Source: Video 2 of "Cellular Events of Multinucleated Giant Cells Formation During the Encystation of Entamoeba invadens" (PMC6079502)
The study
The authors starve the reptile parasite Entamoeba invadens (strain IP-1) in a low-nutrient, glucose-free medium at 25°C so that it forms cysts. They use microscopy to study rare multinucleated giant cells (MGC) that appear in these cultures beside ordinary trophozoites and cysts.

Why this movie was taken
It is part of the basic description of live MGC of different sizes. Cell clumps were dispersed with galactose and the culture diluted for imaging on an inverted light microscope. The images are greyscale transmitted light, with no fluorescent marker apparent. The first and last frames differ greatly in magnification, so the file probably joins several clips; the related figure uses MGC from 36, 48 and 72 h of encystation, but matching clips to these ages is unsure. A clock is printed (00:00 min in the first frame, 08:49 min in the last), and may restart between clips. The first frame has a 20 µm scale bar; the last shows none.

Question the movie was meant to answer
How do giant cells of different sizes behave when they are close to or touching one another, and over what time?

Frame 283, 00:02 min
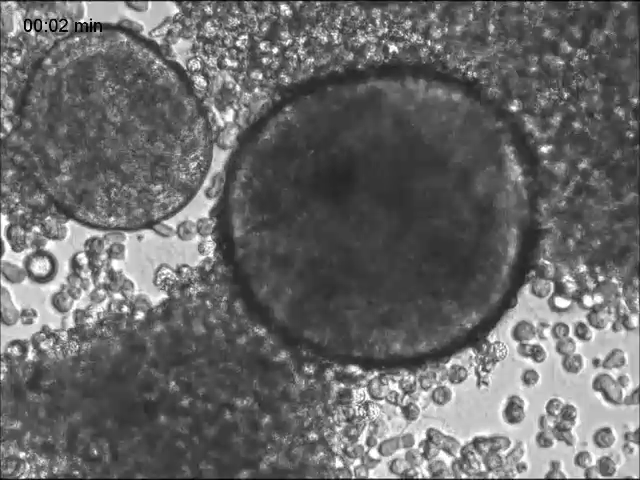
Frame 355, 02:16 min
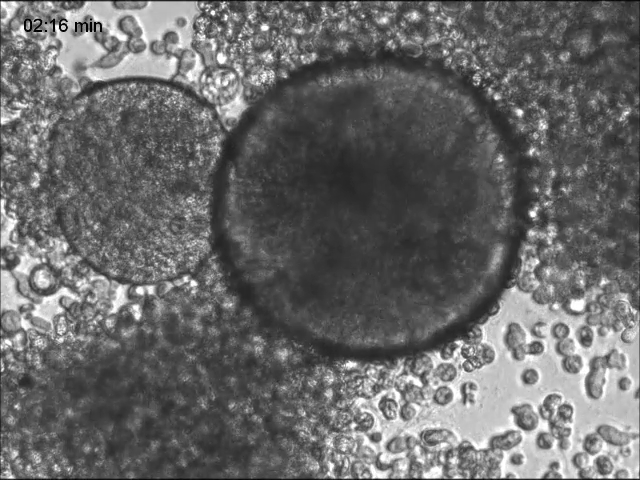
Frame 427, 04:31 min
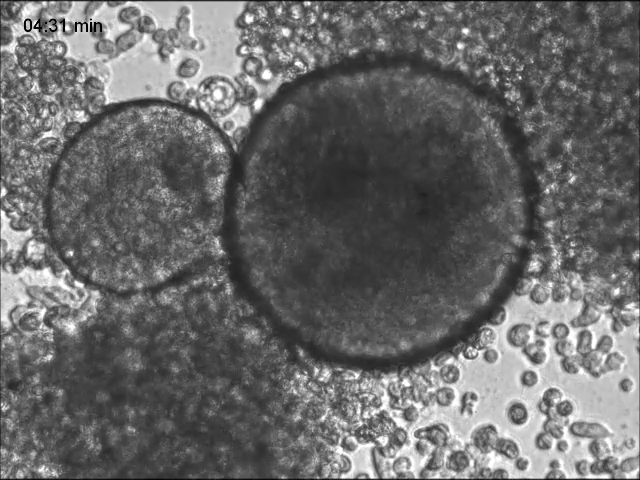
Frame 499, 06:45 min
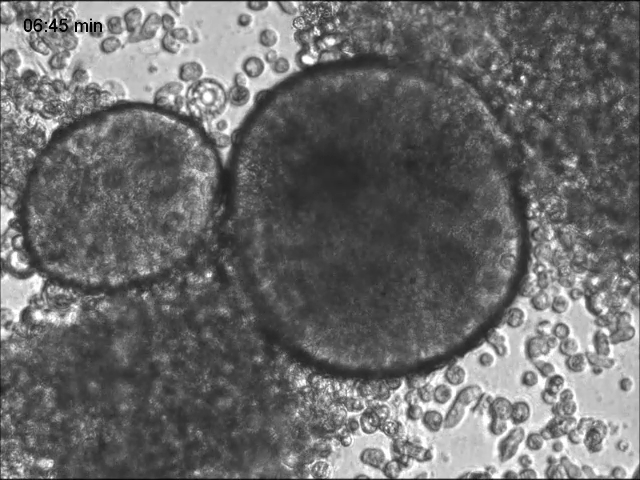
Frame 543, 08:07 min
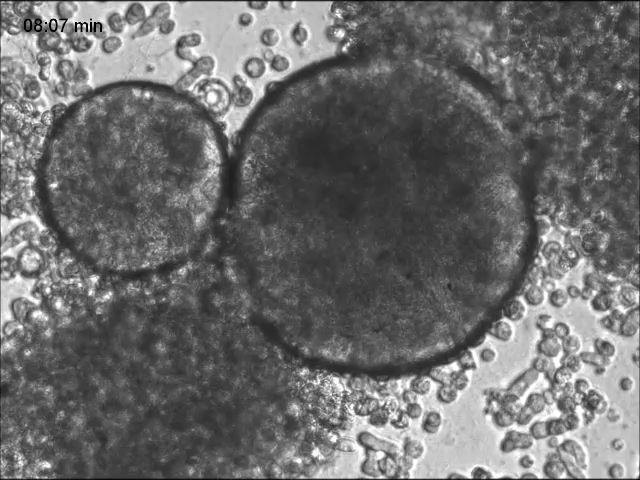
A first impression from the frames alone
Fusion comes after the contact has shrunk and the smaller giant has rounded up, not at its broadest contact. Frames: the giants touch between 00:24 and 00:46. The smaller wraps around the larger through about 04:31, then peels back (05:16–06:45), becomes near-circular (07:39–08:07) and fuses only between 08:07 and 08:11. Established: cortical actin usually keeps membranes from fusing, and membrane tension can favour pore opening and widening. Inference: the rate-limiting event may depend on a tension rise, or on local loss of cortex at the rim, more than on contact area or contact time. If so, adhesion and fusion competence would be separate steps. It is a single pair, so chance timing is possible.

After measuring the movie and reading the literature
Giant amoebae fuse after their contact narrows
In one pair of giant Entamoeba cells the visible contact grew, shrank to about half and began to widen again before the cells fused, so wide contact alone did not trigger fusion in that pair, and what did trigger it was not tested.

No test of tension, cortex or true contact area can be run on this movie, so the mechanism in the first reading stays untested. What can be checked is the order of visible events, in one pair.

The third clip follows a large and a smaller giant cell of Entamoeba invadens from touch to merger. I traced both outlines. The shared edge grew to 104±4 px at 2:12-3:18, shrank to 51±3 px by 6:30-7:03, and the cells merged between frames 543 and 544, within about 1.9 s. Background focus and position were steady, so a refocus or splice did not create it. Broad visible contact for minutes was not enough to cause fusion in this pair.

Three measurements go against the first reading. The contact was widening again before fusion, from 51 to 63±4 px. The smaller cell was elongated (aspect about 1.20) when contact was smallest, and rounded only in the last minute. And it had been just as round at 10 of 102 earlier time points, all during the broadest contact, without fusing. Circularity is weakly higher when contact is short (rho -0.28), which favours the reading a little, but the frames are not independent.

The movie has two other fusions. In clip 2 contact peaked about 45 s before fusion, dipped and partly recovered, as in clip 3; the traced giant was not round. In clip 1 trace and eye disagree on contact, and the smaller cell lengthened. So fusion below the contact maximum is seen in 2 of 3, and rounding in 1 of 3. In the frames sampled, none of five other movies shows two giants fusing.

Geometry limits all this. Between frames 350 and 410 the edges overlap in projection, and a clump hides the lower notch. The pore site cannot be placed, although the upper notch fills first.

The paper already says that 48-72 h giants take longer to fuse; its Figure 2Ac skips the broad-contact stage. It plots neither contact nor tension. Its myosin inhibitor raised giant-cell number, which does not favour a contractile trigger, though the authors credit blocked fission. Elsewhere tension can hinder early and help late fusion steps (abstract), and myoblasts prefer a transient low-tension phase.

My verdict: in this pair adhesion and fusion are separated in time. A random or age-limited wait while slowly moving cells deform is the simplest explanation (inference). It is a modest description that needs many pairs.

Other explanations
1) Tension rise triggers fusion (first reader), about 0.12. Needs a tension measurement or perturbation on many pairs; cannot be run on these movies. For: the smaller cell rounds from 1.20 to 1.04 in the last 60-80 s; tension favours late fusion steps (PMC7615193, abstract). Against: same roundness earlier without fusion; rounding in only 1 of 3 fusions; the myosin inhibitor BDM raised giant number from 1 in 10,000 to 1 in 100 cells (confounded: authors credit blocked cytofission); C2C12 myoblasts prefer transiently lowered tension (PMC7613732). 2) Re-tightening or re-alignment of the contact in one plane triggers fusion, about 0.12. For: contact 51 to 63 px and dark segment 26 to 42 px before fusion, overlap down from about 8 px to below 1 px; clip 2 also re-widens (35 to 50 px). Against: small, 2D, n = 2, noisy trace in clip 2. 3) Projection: early broad contact was mostly one cell lying over the other, with little true apposition, about 0.16. Needs a z-stack; cannot be run. For: lens-shaped double edge in frames 350-410. Against: the small cell is visibly dented against the larger one. 4) Refocus or splice: rejected. 5) Local cortex loss at the upper rim: the upper notch fills first in frame 544 while a dark wall remains below, but that wall is longer than the earlier contact and may be a cleft out of the plane, so the pore site is unresolved.

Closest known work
Nearest: PMC6079502 (opened), the same pair; reports the longer wait of late giants, not the narrowing of contact before fusion. What is left as new is only that description, in one pair. PMC10543420 (opened, passages): review of Entamoeba giants; early giants fuse more readily, competence factor unknown; no contact dynamics in the passages read. PMC7613732 (opened, passages): C2C12 myoblasts, early lowered tension preferred for fusion; same question of tension and fusion, but measured tension and hours, not minutes. PMC7615193 (abstract only): tension hinders the early stalk and helps late pore steps in model membranes. PMC5608890 (abstract opening only): tension raises SNARE fusion in model membranes. Kim et al. 2015 'Mechanical tension drives cell membrane fusion' was seen only as a reference, not opened. That adhesion and fusion are separate steps is established knowledge.

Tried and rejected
Refocus or splice (background sharpness, drift and frame differences steady). Area: smaller giant about -5%; larger giant's +8-10% near 5:00-5:20 may be the trace moving across its thick rim, so neither is used for volume or tension. Rim thickness as a tension proxy: 7 to 9 px, too small and optical. Rounding as a shared predictor: 1 of 3 fusions. Contact length as a shared predictor: clip 1 trace and eye disagree (trace slips of 8-9 px in frames 37-44). Pore site: not resolvable at 1.9 s per frame in one focal plane. Not run: z position, membrane label, tension or osmotic tests, which need new experiments.

